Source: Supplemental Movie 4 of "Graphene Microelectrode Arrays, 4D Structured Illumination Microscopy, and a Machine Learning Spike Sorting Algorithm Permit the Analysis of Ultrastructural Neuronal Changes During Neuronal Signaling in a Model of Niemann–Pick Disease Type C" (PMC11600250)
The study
The authors culture primary hippocampal neurons from postnatal day 2 rats for over three weeks, record electrical activity and calcium, and test the effects of U18666A, an inhibitor of intracellular cholesterol transport used to mimic Niemann-Pick disease type C.

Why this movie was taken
It is the treated counterpart of a control movie (Movie 3). The neurons were given U18666A (10 µM, added daily from day 24 in culture). They express the calcium sensor GCaMP7b, delivered by a virus under a synapsin promoter, so the grey signal shows the labelled neurons and gets brighter when calcium rises. Imaging is sectioning structured illumination microscopy (488 nm, 60x water lens). There is one greyscale panel with no printed clock, label or scale bar. The recording covers 40 s, with 20 time points and 12 optical sections at each; several frames in the file look nearly identical.

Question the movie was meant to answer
What do the fine neuronal structures look like after U18666A treatment, and do their shape or calcium signal change during the recording?

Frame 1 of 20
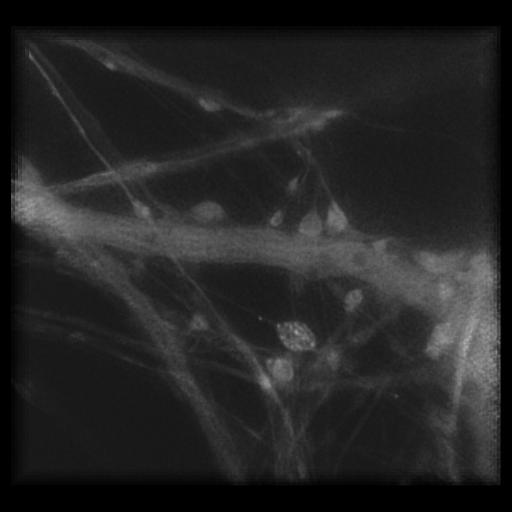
This is a mature hippocampal network, more than three weeks in culture, in which axons carry spikes to synaptic boutons. Each spike opens voltage-gated calcium channels, and GCaMP7b in the cytosol brightens as it binds the incoming calcium. U18666A inhibits NPC1, the protein that exports cholesterol from late endosomes and lysosomes (PMC4718804), so cholesterol is expected to build up there, which could alter transport, bouton shape and excitability.

The scale is subcellular. If this microscope covers about 44 µm, as comparable sectioning instruments with a 60x water lens do (PMC10890859), the main cable is some 4 µm thick, a stout dendrite or tight neurite bundle, and the tapered bodies along it are about 2 µm wide. They are therefore probably swollen boutons or varicosities on stalks, not cell bodies. Conventional boutons measure about 1 µm (PMC6582627), so these are large, though the frame alone cannot blame the drug.

Most swellings glow evenly, as GCaMP7b does at resting calcium, though one frame cannot establish inactivity. One spindle-shaped swelling, about 4 by 3 µm, is packed with bright grains: perhaps crowded organelles, autofluorescent lysosomes or aggregated sensor. A separate bright bead lies about 2 µm beyond its tip, along a faint strand; cholesterol itself is not labelled.

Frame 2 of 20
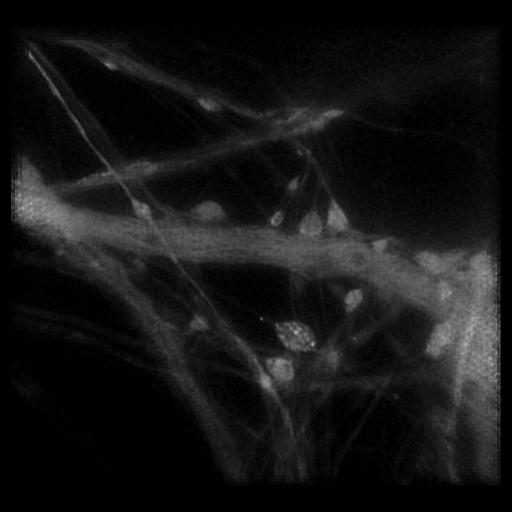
The labelled neurites show no calcium response over this step, roughly 2 s. A burst would load active boutons and their parent neurites with calcium and brighten them above their neighbours, yet the larger tapered swellings along the main cable keep much the same relative signal. The cell-free gaps darken too, while some thin strands sharpen and the lower neurites fade, which fits a change in depth weighting or background better than a fall in calcium. Isolated spikes could still have gone undetected, because the signal from one spike can decay between samples taken this far apart.

The cables and swellings hold their positions, so tension and adhesion appear balanced over this interval, and no neurite visibly retracts or breaks. The speckled swelling keeps its outline and most of its bright grains, which argues for discrete internal bodies rather than a passing calcium spark. The separate bead beyond its tip also stays put, about 2 µm away, so any transport along that strand is paused for now. Crowded organelles and aggregated sensor both remain possible, and neither can be assigned to U18666A from one structure.

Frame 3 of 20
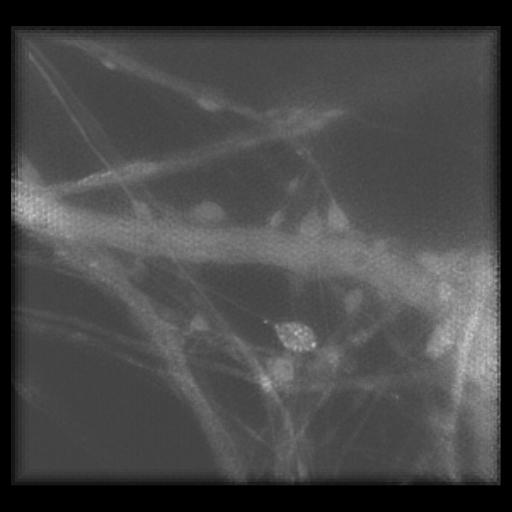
Cargo starts to move: the bright bead beyond the speckled swelling has shifted about 0.5 µm toward its tip along the faint strand, while neighbouring structures have not. That is roughly 0.25 µm per second, a plausible pace for motor-driven transport in a neurite. The bead could be an endolysosome, a clump of sensor or a small travelling bulge of cytosol. A lengthening or shortening process carrying the bead would look similar. Because the parent cell body is out of view, the direction cannot be called retrograde or anterograde.

No calcium response accompanies it. A burst would brighten GCaMP7b inside neurons only, but the cell-free gaps lift as much as the neurites do, so the overall brightening is background. The tapered swellings above the main cable lose contrast while the lower cables and crossing strands gain it. This supports the earlier reading that the lower neurites had not lost calcium, and suggests neurites lying at different depths, with upper and lower layers contributing unequally.

The speckled swelling keeps its outline and grains, gaining contrast with the lower layer.

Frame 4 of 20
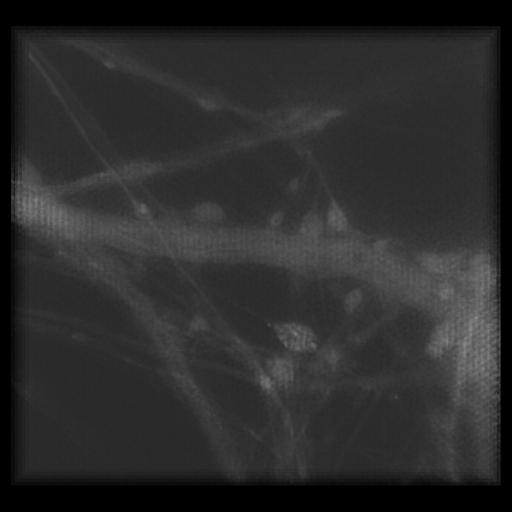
The bead keeps travelling toward the speckled swelling, covering about another 0.5 µm and closing to within 1 µm of its tip. Two steps in the same direction at the same pace favour directed movement, by transport along the strand or by its shortening, over random jiggling. Neighbouring structures have hardly moved, so this is not drift.

The neurites again show no calcium transient. GCaMP7b dims across cables, swellings and cell-free gaps together, whereas a real fall in calcium would spare the gaps. The small swellings around the main cable regain some contrast as the lower strands fade slightly, so the balance between layers shifts back a little.

A small swelling just above the cable has a bright rim around a darker centre. At only about 1 µm across it is too small to hold a nucleus, so the dark core is probably a vacuole or organelle that excludes the cytosolic sensor.

The speckled swelling keeps its outline, but stripes left by image reconstruction cross it and the cables, so its grains cannot be compared reliably here.

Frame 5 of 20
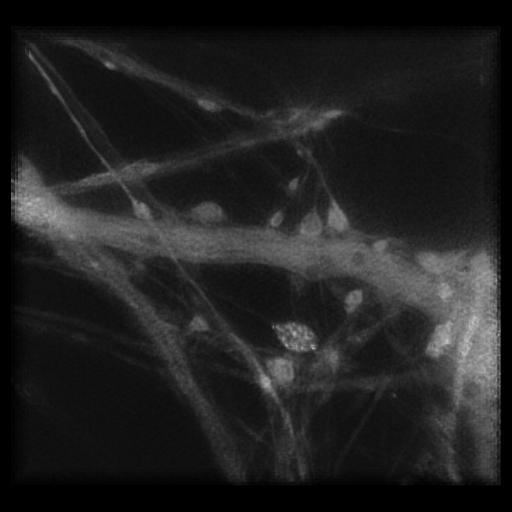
The bead is almost at the speckled swelling, having moved about another 0.5 µm to lie roughly 0.4 µm from its tip. Three similar steps toward the same end suggest a delivery along the strand, or a process being drawn in; the swelling itself keeps its outline. Its discrete grains are clear again but have partly changed arrangement since the start, more than the smooth swellings nearby, so its contents are probably moving too.

The neurites appear to hold their calcium steady. GCaMP7b brightens in cables and swellings while the gaps darken, the pattern a synchronous burst could give. However, the larger tapered swellings keep the same brightness relative to the main cable, and the striping vanishes at the same moment, so stronger image contrast is the likelier cause. A shared rise cannot be excluded. Upper swellings gain contrast while the lower strands lose it, again pointing to separate depths.

The main cable resolves into parallel filaments running lengthwise around dark round patches about 1 µm across, probably sensor-excluding vacuoles or organelles. Tapered swellings beside it send stalks toward a shared junction on the upper bundle. The neurites remain continuous.

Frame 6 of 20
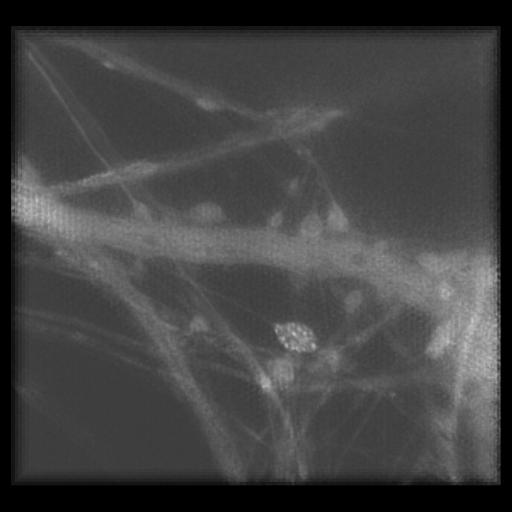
The bead reaches the speckled swelling: it is no longer separate and a bright grain sits at the tip. In about 8 s it has covered nearly 2 µm, so this looks like arrival of cargo or the end of a process being drawn in, rather than a fixed varicosity. Whether it has fused, docked or merely lies against the swelling cannot be resolved.

The neurites show no calcium event. GCaMP7b reports calcium only inside labelled neurons, so the strong rise in the cell-free gaps is background. Against it, the swellings lose contrast without any one flaring, although this veil could hide a small transient.

The change is selective. The tapered swellings and the dark patches in the main cable blur, while faint neurites in the lower gaps become clearer. Extra haze alone should not reveal faint strands, so upper and lower layers probably contribute differently from image to image. The emerging strands are therefore not new growth.

Neurite paths and swelling positions persist. The speckled swelling's grains match their starting arrangement less well than its smooth neighbours do, which favours moving organelles or aggregates over fixed structure or calcium sparks.

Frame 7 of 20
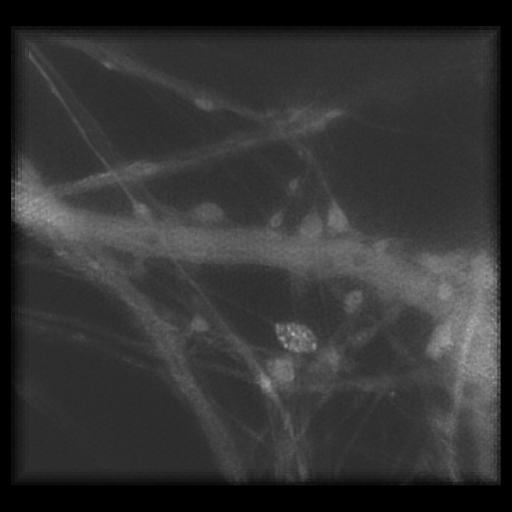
The speckled swelling is reshuffling its contents. Its outline is unchanged, but after 12 s the pattern of grains resembles the first frame only about half as well as a perfect match, while smooth swellings nearby keep more than 80 percent of theirs. The same image processing applies to all of them, so the grains are probably moving: organelles jostling or being carried inside the swelling, or drifting aggregates. The bead that arrived has not reappeared outside the tip.

The neurites show no calcium event. GCaMP7b dims in cables, swellings and gaps together, so most of the drop is lost background, and no swelling brightens against its neighbours. A small transient between samples could still be missed.

The swellings around the main cable regain crisp edges while the strands in the lower right gaps fade. This reverses the last step within about 2 s, supporting a shift in the contribution of upper and lower layers rather than growth or retraction. A thin neurite, present since the start, crosses the main cable to the bright node below, so some processes probably pass over or under the cable without joining it.

The small swelling beneath the cable keeps a bright rim around a darker, probably vacuolar or organelle-filled, centre.

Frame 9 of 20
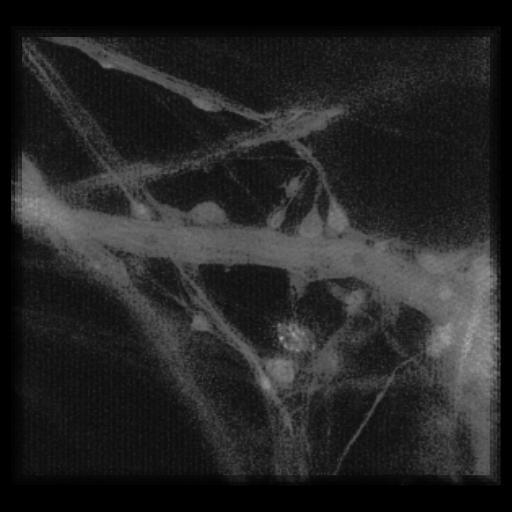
The neurites show no identifiable calcium event, and the striking change of appearance is probably not biological. Cables turn flat with ragged, noisy borders and the gaps fill with grain, so this image was probably reconstructed or combined differently. No swelling's GCaMP7b clearly flares above its neighbours, though small changes cannot be judged here.

The wiring itself persists. The tapered swellings above the main cable again send stalks toward the upper bundle, consistent with being tethered there, and the two small swellings beside them lie along one fine neurite. The spiky outline of the outer one cannot be trusted amid this noise. A thin strand stands out alone from the dense mass through the lower gap, but a faint trace of it was already present in earlier frames, so it is not new growth. Equally, the fading lower-left strands need not have retracted.

Noise hides the margin of the speckled swelling, so its rounder look and one-sided grains do not show swelling, lysis or redistribution. The bead that reached its tip cannot be seen outside it. The strand leading up from it toward the main cable is likewise too ragged to identify as its process.

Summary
These neurites, probably seen in a field about 45 µm wide, run in thick cables with bouton-sized swellings on stalks; the earlier picture of a network of cell bodies was a misreading of scale. Adhesion between shafts can bundle axons while tension opposes it (PMC5478281). At about 2 s per frame, the architecture stays in place apart from a slow shared drift of about 0.25 µm. Background rises at 4, 10 and most strongly 30 s (frames 3, 6 and 16) are not calcium, and the odd look at 16 s (frame 9) is probably a reconstruction change. Upper and lower neurites gain contrast in opposition, probably because they lie at different depths.

The main event is movement at one speckled swelling. A bright bead about 2 µm from its tip moves in between 2 and 10 s (frames 2 to 6) at about 0.2 µm per second. A bead re-emerges at 22 to 24 s, is back out by 32 s (frame 17), then moves partly inward again by 38 s.

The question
After U18666A, neurites remain continuous, bundled and beaded, with large swellings about 1 to 2 µm wide and one grain-filled swelling about 4 by 3 µm. Their outlines barely change in 40 s; what moves is the bead and the grains. The authors report enlarged synaptic boutons in this movie. Compared with the control movie, the compact bright bodies here do tend to be larger at the same image scale, but the result depends on which bodies are counted, and one field each with no scale bar cannot prove a drug effect. The control has thick cables too, so bundling is not specific to U18666A. No swelling shows a convincing calcium transient. A 30 percent rise in one would be evident in most of them, but briefer or smaller events could be lost, and a rise shared by all is hidden because contrast changes from frame to frame. Stable calcium here does not prove silence. Upper swellings slowly dim by roughly 15 to 40 percent relative to the main cable, which depth drift or bleaching could explain.

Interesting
First, the bead shuttles in and out along a faint strand. It may be an endolysosome, since these can move both ways with kinesin and dynein (PMC9452499), in which case some transport persists under the drug; a process retracting and extending is the alternative. I am confident it moves, unsure of its identity, and cannot tell whether the same bead returns. Faster imaging with LysoTracker and separate kinesin and dynein inhibition would test this.

Second, grains inside that swelling rearrange over about 10 s while smooth neighbours hold their pattern, so I am moderately confident they move. Organelles, autofluorescent lysosomes and aggregated sensor remain possible, and it could be a fragment of another cell. LAMP1, filipin and Iba1 staining, plus unlabelled cultures, would separate these.

Third, stalked swellings lean toward a shared junction on the upper bundle, perhaps boutons held under tension. Synapsin staining would test whether they are boutons; cutting one stalk and measuring recoil, in treated and control cultures, would test the tension.

